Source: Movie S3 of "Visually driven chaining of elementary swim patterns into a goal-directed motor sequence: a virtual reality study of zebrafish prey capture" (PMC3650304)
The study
The authors film zebrafish larvae hunting a single paramecium, then show computer-generated targets to partly restrained larvae and test how visual feedback affects their movements.

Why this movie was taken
It is an example of the closed-loop virtual reality experiment. A larva (6-8 days post-fertilization; wild type or nacre, not stated which) is held by a thin agarose collar around the ear and swim bladder, leaving eyes and tail free. Lower panel: the larva under infrared dark-field illumination, head up; no fluorescent marker. Upper panel: the stimulus frames, overlaid afterwards, with a small white 2:1 rectangle (target) on a black background with gray rectangles. If a sensor detects a tail movement crossing a threshold, the computer quickly shifts target and background together, bringing the target near the centre of the visual field; the target then moves on over a stationary background. Target size and speed can be changed at each update. Recorded at 500 frames/s, played back in real time; no clock or scale bar.

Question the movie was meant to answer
How, if at all, do the larva's tail and eyes move as the target moves and is updated?

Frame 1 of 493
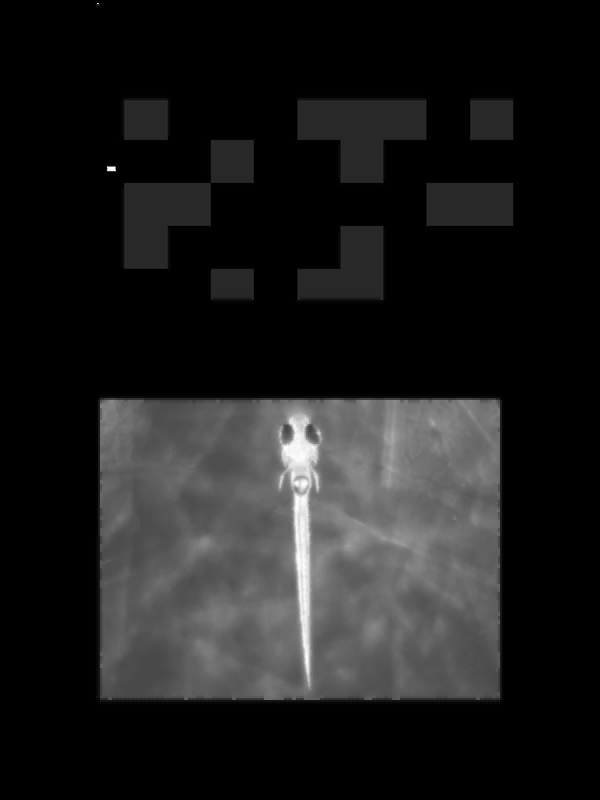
This larva is a visual predator held by a collar of agarose, with its eyes and tail free, so it can express a hunting decision without moving toward the prey. Work in other larvae shows that retinal ganglion cells carry small-object motion mainly to the opposite optic tectum. Tectal and pretectal circuits then recruit hindbrain and reticulospinal neurons, which drive spinal motor neurons and axial muscle. In free larvae, hunting typically begins when both eyes rotate nasally, widening the binocular field ahead, while unilateral tail bends turn the body toward the prey. Each turn normally recentres the prey on the retina. Here the computer supplies that consequence, testing whether the larva continues a hunting sequence when its tail movement appears to work.

At present the larva appears to be at rest. Its tail extends almost straight behind the swim bladder, with only a slight lean toward the tip and no propulsive bend. The darkly pigmented eyes are not symmetrical: the target-side eye lies nearly parallel to the body axis, while the other is already turned nasally by almost 20°. Gaze is therefore biased toward the target's side, but the two eyes together are far from converged. The target sits far to one side of the stimulus field, where probably mainly the eye on that side could see it. Whether the larva has detected it cannot be told from one frame.

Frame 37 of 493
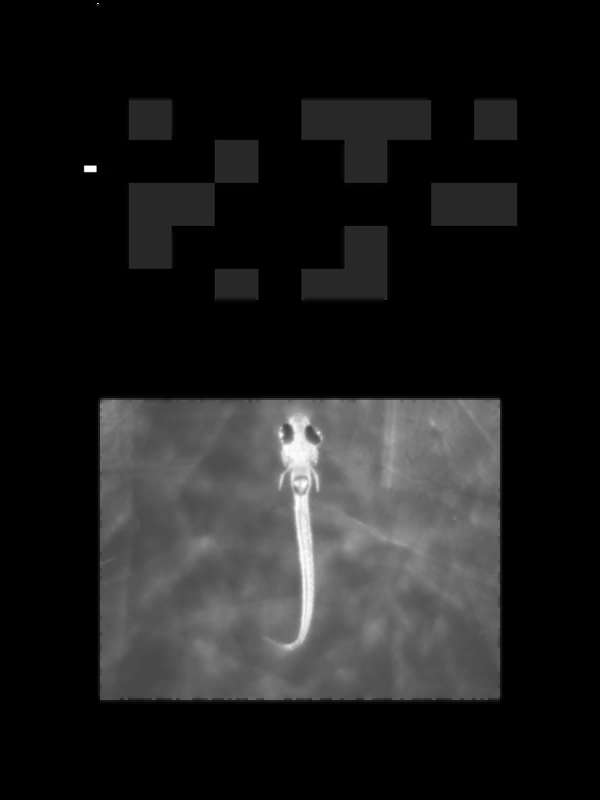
The larva has turned a passing small target into an orienting response: the caudal tail bends sharply toward the target's side in a J-shaped hook, while the rostral trunk stays much straighter. The tail was still while the target drifted farther outward, then bent late in the interval, the mid-trunk first bowing away from the target before curvature gathered toward the tip. This looks like the J-turn free larvae use to reorient toward prey. Motor neurons probably contract the caudal muscle more strongly on the target side; in other larvae, tectal output to midbrain reticulospinal neurons contributes to prey-directed steering.

Both eyes turn toward the target. The eye opposite it rotates nasally by about 16°, starting at or just before the tail, and the target-side eye follows about 15 ms later, rotating temporally by about 10°. Convergence therefore rises only slightly, and the movement is mainly a conjugate gaze shift, as tethered larvae make with same-side turns, nasal eye first (PMC7618497). The larva is orienting to the target, but whether it has entered a full hunting state is less certain. The background has just begun to shift and the target has enlarged, so the bend evidently triggered the update. The bend began about 45 ms earlier, so this first turn was launched before the larva received any feedback from it.

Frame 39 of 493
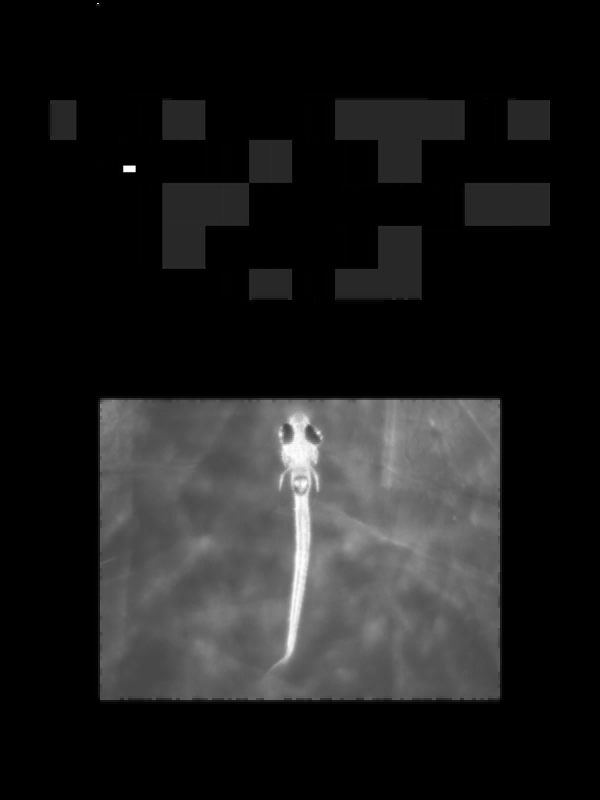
The larva is releasing its first turn while the display starts to supply the turn's visual consequence. The caudal hook opens over these two frames and shrinks to a small bend near the tip, still toward the target, while the mid-trunk loses its slight bow to the opposite side. Target-side caudal motor drive is probably falling, letting elastic recoil and water drag unbend the tail, perhaps helped by opposite-side muscle. No bend of similar size appears on the other side, so the movement remains one-sided, as in a J-turn, though a repeat hook could still follow.

Target and background sweep together toward the centre, as the scene would if the body were rotating toward the prey. Visual processing in larvae usually takes longer than this brief interval of about 12 ms, so the unbending is more likely part of the original motor command than a reaction to the shift. The eye opposite the target stays rotated nasally, while the target-side eye begins to swing back from its temporal turn. That combination starts to turn the gaze shift into a mild convergence, but the interval is too short to show a lasting state.

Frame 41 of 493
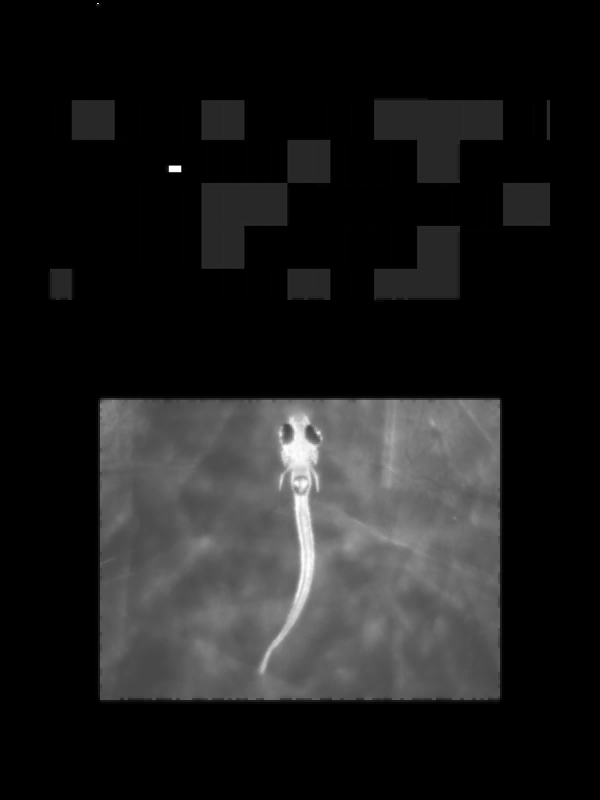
The larva is bending again toward the target side, so the unbending I described was not the end of the turn but a lull between bends within it. Over these two frames the caudal half swings back toward the target, while the mid-trunk bows to the opposite side, giving a shallow S behind the held head. The first hook formed through the same shape with a bow about twice as large, so this bend repeats the same motor pattern more weakly in the trunk rather than recruiting more of the body. The opposite bow could reflect active muscle there, or passive recoil of the trunk against the collar and water. Repeated bends to one side are typical of J-turns (PMC3640207), and spinal circuits could produce them under a sustained, lateralized descending command.

The scene is still sweeping inward, so this bend accompanies feedback without necessarily being caused by it. The eye opposite the target holds its nasal turn, while the target-side eye continues a slow return from its temporal turn, so the original gaze shift is only partly held while the tail works.

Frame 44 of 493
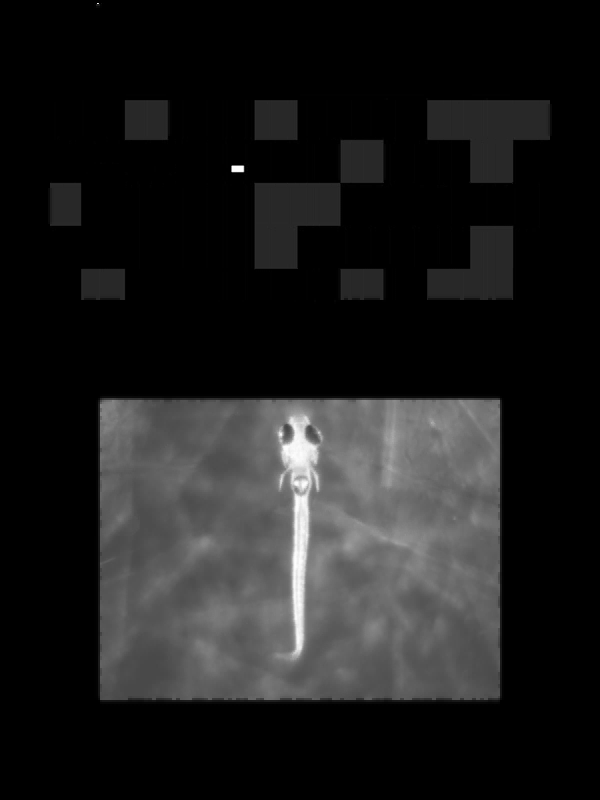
The larva carries its second bend toward the target into another J-shaped hook, then begins to relax it. The caudal bend first tightens and its curvature concentrates toward the tail tip while the trunk straightens. The hook then shrinks to a short curl at the tip, with no comparable bend to the other side. A plausible mechanism is that segments contract in sequence from front to back, so target-side drive falls first rostrally and lasts longest caudally, with elasticity and water drag helping the straightening. The movie gives a view about every 6 ms and each bend spans several views, so the tailward travel is a real progression and not an effect of unrelated flicks.

The repeated hook strengthens the J-turn reading: in free larvae, one-sided distal bends rotate the body with little forward thrust. The target has now been swept most of the way to the midline but remains on the same side, so the larva may still be carrying out its original command; feedback need not be driving this bend. The eye opposite the target stays nasal, while the target-side eye has nearly returned to its resting angle.

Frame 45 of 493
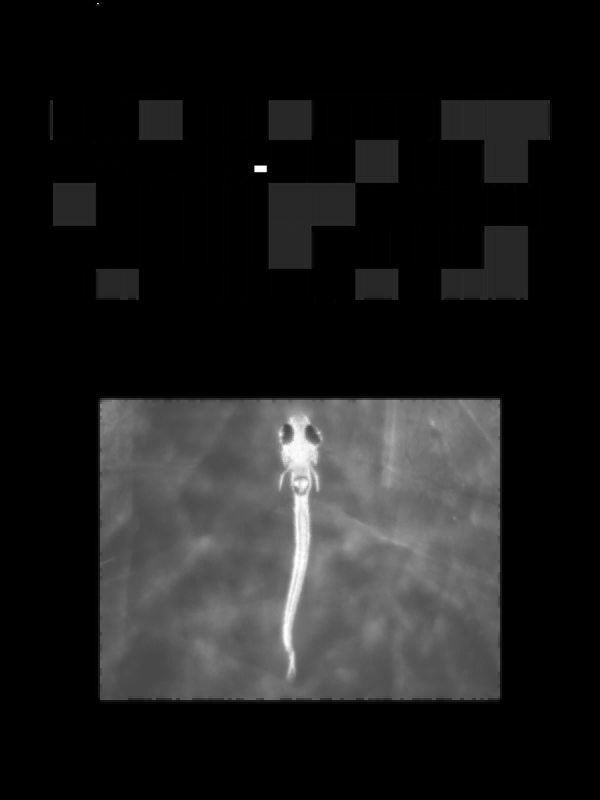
The larva starts another bend toward the target within the same bout, so the shrinking hook was again only a pause between bends. Its mid-trunk bows away from the target and the caudal half swings back toward it, remaking the shallow S seen before the second hook. The last stretch of tail now angles slightly the other way. That tip probably trails because water drag on the thin fin fold holds it back while segments farther forward contract on the target side, though brief opposite-side contraction could look the same.

The return of this shape confirms that each bend starts in mid-tail and reaches the tip last, fitting a rhythmic spinal output biased to one side by descending drive.

The target sweeps closer to the midline, moving somewhat farther than the background in this step. The bending persists as the target's offset shrinks, so the larva is probably still executing its original command. The eye opposite the target stays nasal and the target-side eye is back near parallel to the body. The brief gaze shift has thus left a modest convergence, about 14° more than at rest.

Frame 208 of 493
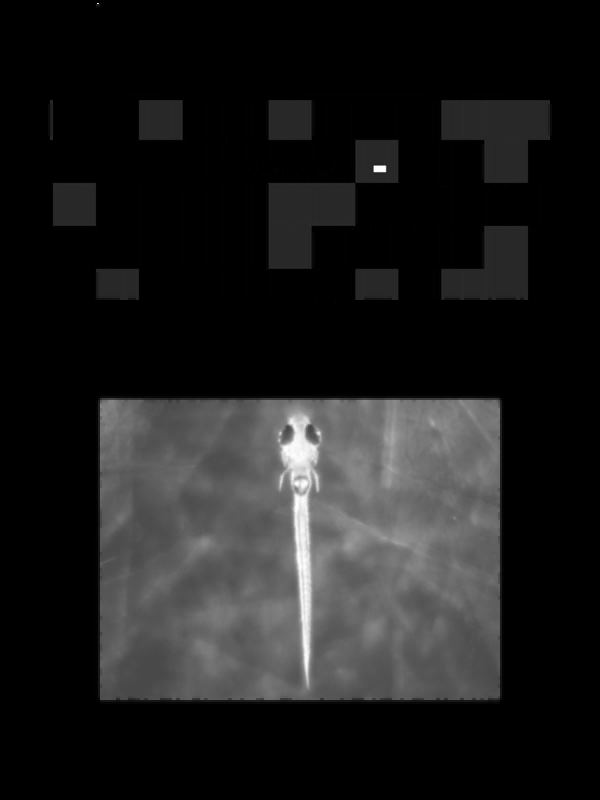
The larva finishes its first bout, rests, and then begins to shift its gaze to the target's new side. The tail throws four more hooks toward the target, about 30 ms apart and progressively smaller, with return strokes that bring it back only about to its resting line. The bout ends roughly 0.2 s after it began, so the descending drive to target-side spinal circuits probably fades over several cycles. The tail then straightens slowly and stays at rest for more than 0.8 s. The background holds its shifted position even though hooks continued after the sweep, so the display gives this whole bout one update.

The target drifts steadily back across the midline and onto the opposite side, where the larva's other eye and tectal lobe should increasingly represent it. During the quiet period the eyes hold their modest convergence and drift by only a few degrees, so any smooth tracking is weak. In the last 10 to 15 ms the larva breaks this calm with its eyes alone: the formerly target-side eye swings nasally by about 17° and the other turns back temporally by about 8°, while the tail is still straight. Both rotations carry gaze toward the target, so the pause probably reflected a decision building up or a refractory period, not lost interest.

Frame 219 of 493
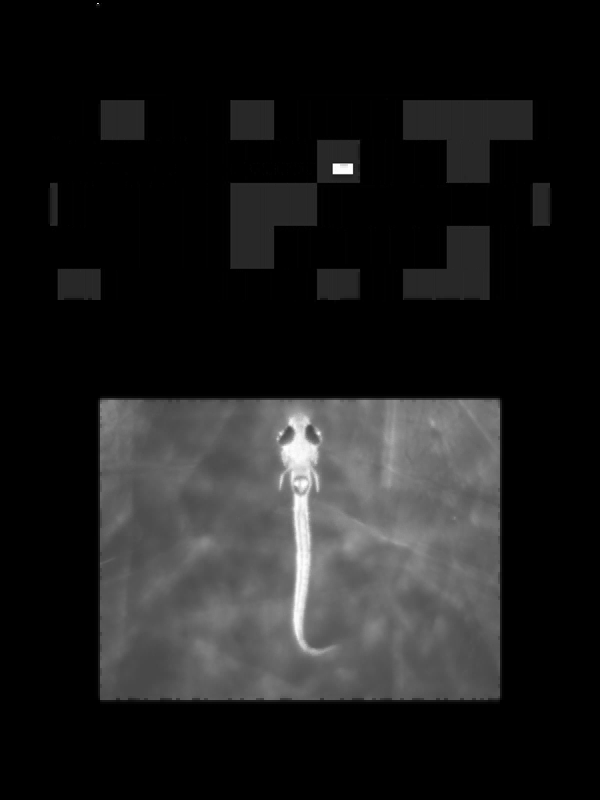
The larva answers the target's crossing with a second J-turn, a near mirror image of the first, so the quiet period was a pause between orienting bouts. From rest, its mid-trunk bows away from the target and its caudal tail swings toward the new target side, tightening into a large hook that then shrinks toward the tip. A second bend follows on the same side and ends in a smaller hook. The reversal suggests that target position selects which side of the reticulospinal and spinal network is driven, rather than the larva repeating a fixed turn.

The scene stays still through the peak of the first hook, so that bend was launched without feedback. Target and background then sweep inward and the target enlarges, as prey would if the larva had turned and approached. The eye opposite the target completes a fast nasal swing of more than 30°, while the target-side eye first turns temporally by about 10° and then reverses, ending as nasal as before. This matches the biphasic convergent saccade that hunting larvae make toward eccentric prey (PMC7618497). The angle between the eyes roughly doubles to nearly 60°, so this is the larva's first strong convergence in the movie. It extends binocular coverage ahead and marks entry into the hunting state more clearly than the first turn did.

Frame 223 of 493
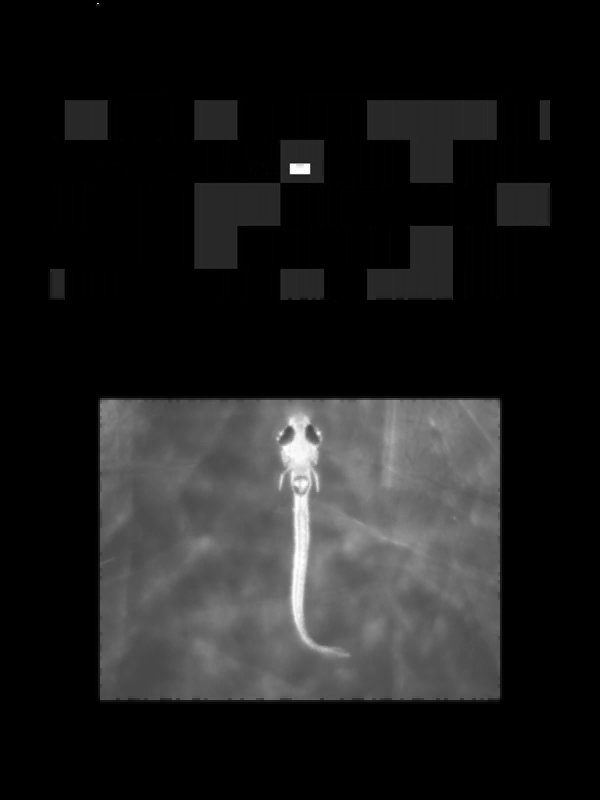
The larva adds a third bend to its second J-turn, still toward the side from which the target is being swept. The previous hook opens to a nearly straight tail whose tip turns slightly the other way. The mid-trunk then bows away from the target side as the caudal half swings toward it, with the tip lagging, and the curvature finally gathers into a new caudal hook. This order again shows a bend progressing tailward, probably through sequential contraction of target-side segments while drag holds back the tip.

The target slides inward with the background, now reaching the larva's midline, yet the tail still hooks as though the target were lateral. The bout is therefore probably running on a command set before the update, with visual feedback, about 50 ms old, too recent to stop it. Both eyes stay angled nasally, as expected if the larva is still engaged and keeping the space ahead in binocular view.

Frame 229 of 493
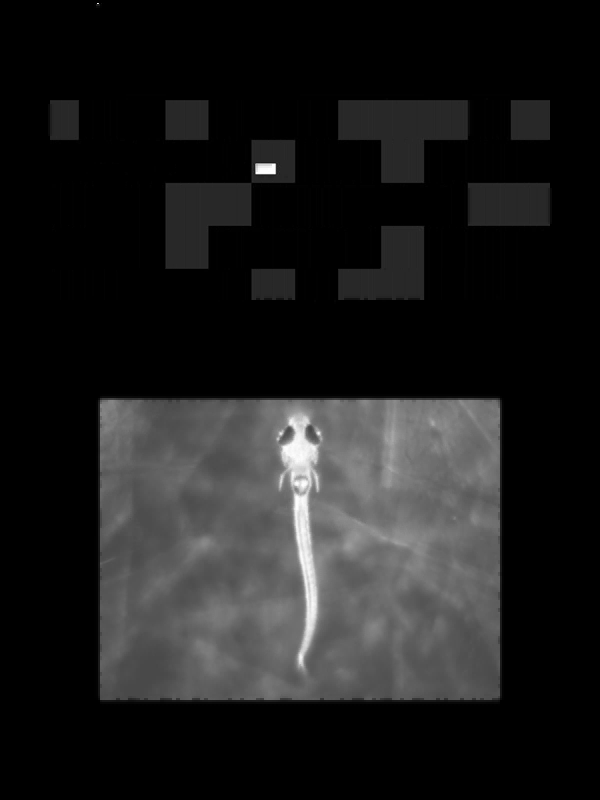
The larva keeps its second turning bout going after the display has carried the target past its midline, so the tail is not simply following current target position. The hook opens and the caudal tail bows toward the former target side while its tip curls back to the body axis. The caudal half then swings out again into a smaller hook, which has already unbent by the end. The tip never clearly crosses the midline, so steering still looks biased to that side. The counter-curl could be drag on a lagging tip, or opposite-side muscle joining in a more alternating rhythm; body shape alone cannot separate them.

The sweep stops as this hook forms, and the target starts drifting back toward the midline over a still background. No answering bend to its new side appears, probably because descending drive outlasts the update, or because the target is too central to demand a turn. The eyes hold their nasal angle, consistent with continued hunting.

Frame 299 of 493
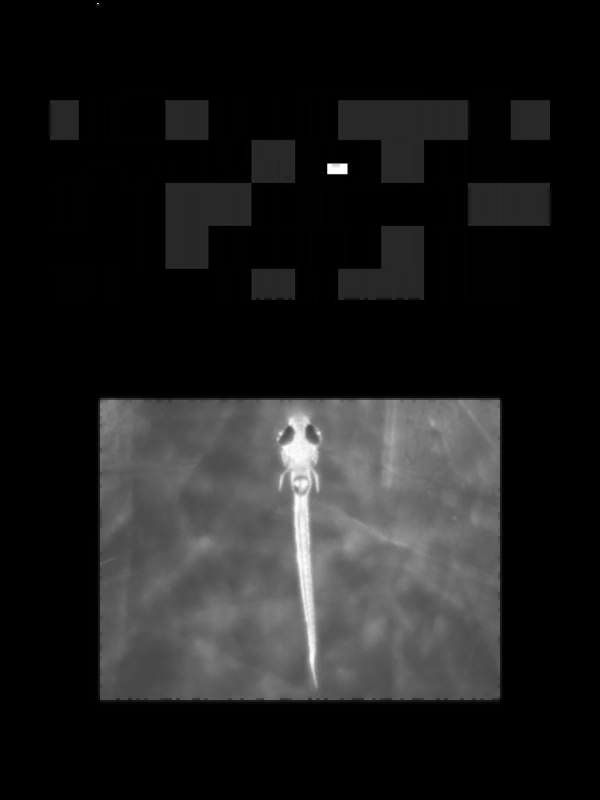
The larva throws one more clear hook and a final weak curl toward the same side, then ends its second turning bout and returns to watchful quiet while the target again crosses its front. Its tail settles into a shallow caudal bend toward the side of that turn, then eases closer to straight far more slowly than any swimming bend. Rhythmic drive has probably stopped, leaving fading tonic activity in target-side muscle or slow elastic recovery. The background stays fixed through these last bends and the rest, so they bring no second update.

The target drifts past the midline, back toward the side that evoked the second turn, so that eye and the opposite tectum should increasingly represent it. No full hook has followed in almost 0.4 s, as in the previous, longer pause, which supports the idea that a near-central target calls for little turning, although a refractory interval could look the same. At the end, the tail tip shows a slight kink, too small by itself to call a new bout. Both eyes remain angled nasally, with the strong convergence nearly unchanged, so hunting engagement probably persists.

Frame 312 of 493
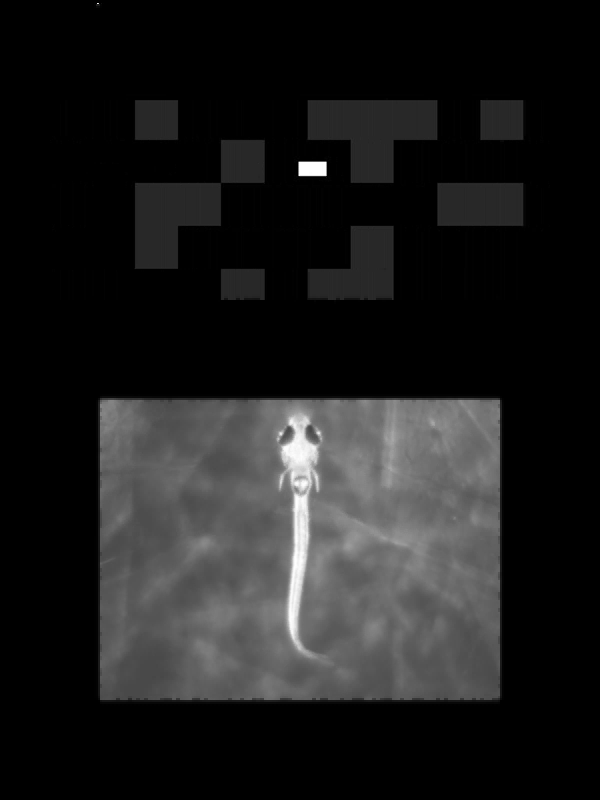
The larva breaks its quiet with a third J-turn, again toward the side the target occupies and the same side as its second turn. From near rest, its mid-trunk bows away and the caudal tail swings out with a lagging tip, then gathers into a large hook. Two smaller hooks follow on that side, about 30 ms apart, with the tip curling back to or slightly past the body axis between them. Lateralized descending drive is probably pacing repeated contractions of target-side muscle; water drag or some opposite-side muscle could produce the counter-curl.

The target was only modestly off the midline, less than half as far as at the second turn, so my suggestion that near-central prey call for little turning is weakened; a refractory interval, or accumulation of visual evidence, better fits the preceding pause.

The scene stays fixed through the first hook and while the second forms, so both bends began without feedback. Target and background then sweep inward and the target enlarges, simulating approach, while the eyes hold their nasal angle, consistent with a continuing hunt.

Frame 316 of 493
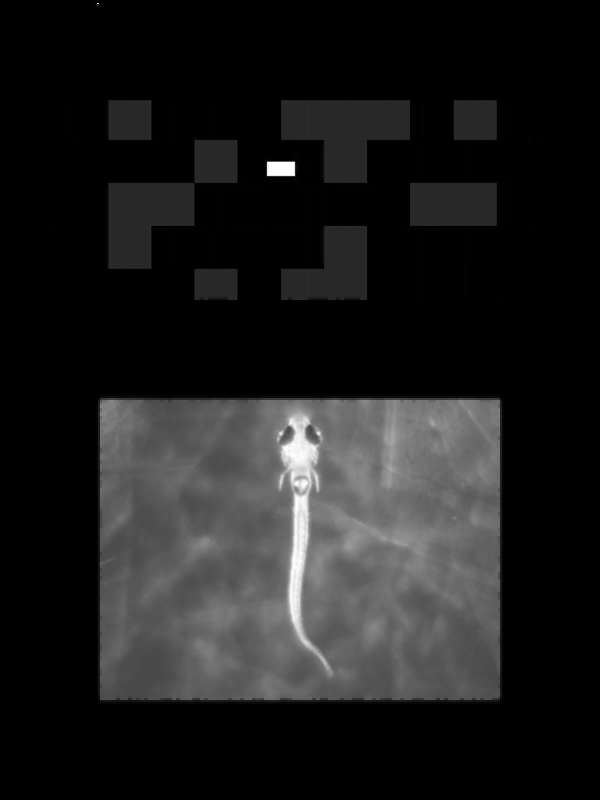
The larva keeps its third bout going, with another alternation of a small return stroke and a bend toward the target's original side. As the last hook opens, the caudal trunk bows toward that side while the tip swings slightly past the body axis the other way, much as it did between the earlier hooks of this bout. The caudal tail then sweeps back toward the original side, its tip trailing at first. The open bend at the end is the same shape that came just before each earlier hook, so it is a phase of the cycle and not a change of gait. Excursions remain about twice as large on the original side, so descending drive is probably still biased. The tip's repeated crossing, which the first bout lacked, suggests some opposite-side muscle contraction, although drag on a lagging tip could still contribute.

The scene sweeps steadily until the target crosses the midline, yet the final bend still points to the side it left. The larva is probably completing its original command, since the update began only about 50 ms ago. Both eyes stay angled nasally, consistent with continued pursuit.

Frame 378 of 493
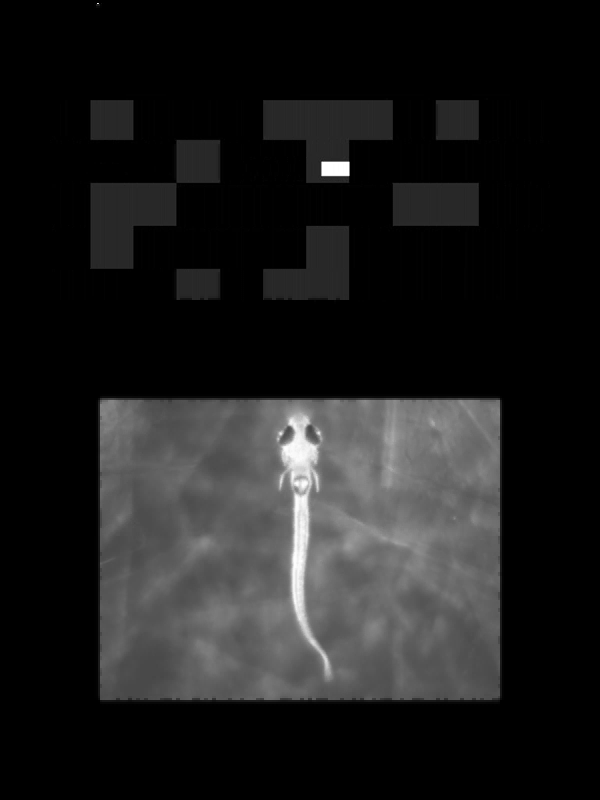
The larva finishes its third turn, rests, then launches a fourth bend toward the target's side, repeating its bout-and-pause hunting rhythm. First the tail runs through several more cycles: three further clear bends toward the target's original side, even though the sweep has left the target across the midline, separated by return strokes that still take the tip slightly past the body axis. This again fits descending drive outlasting the update, with a side bias that persists to the end of the bout.

The tail then straightens and stays quiet for about a quarter of a second while the target drifts back across the midline over a still background. Late in the interval the mid-trunk bows away and the caudal half swings toward the target, its tip lagging, as at the start of earlier J-turns. The background has not moved, so this bend began without feedback. The target is again only modestly lateral, and this pause is shorter than the earlier ones; perhaps continued engagement, or the target's faster return to that side, lets tectal drive reach threshold sooner. Both eyes stay angled nasally, consistent with a continuing hunt.

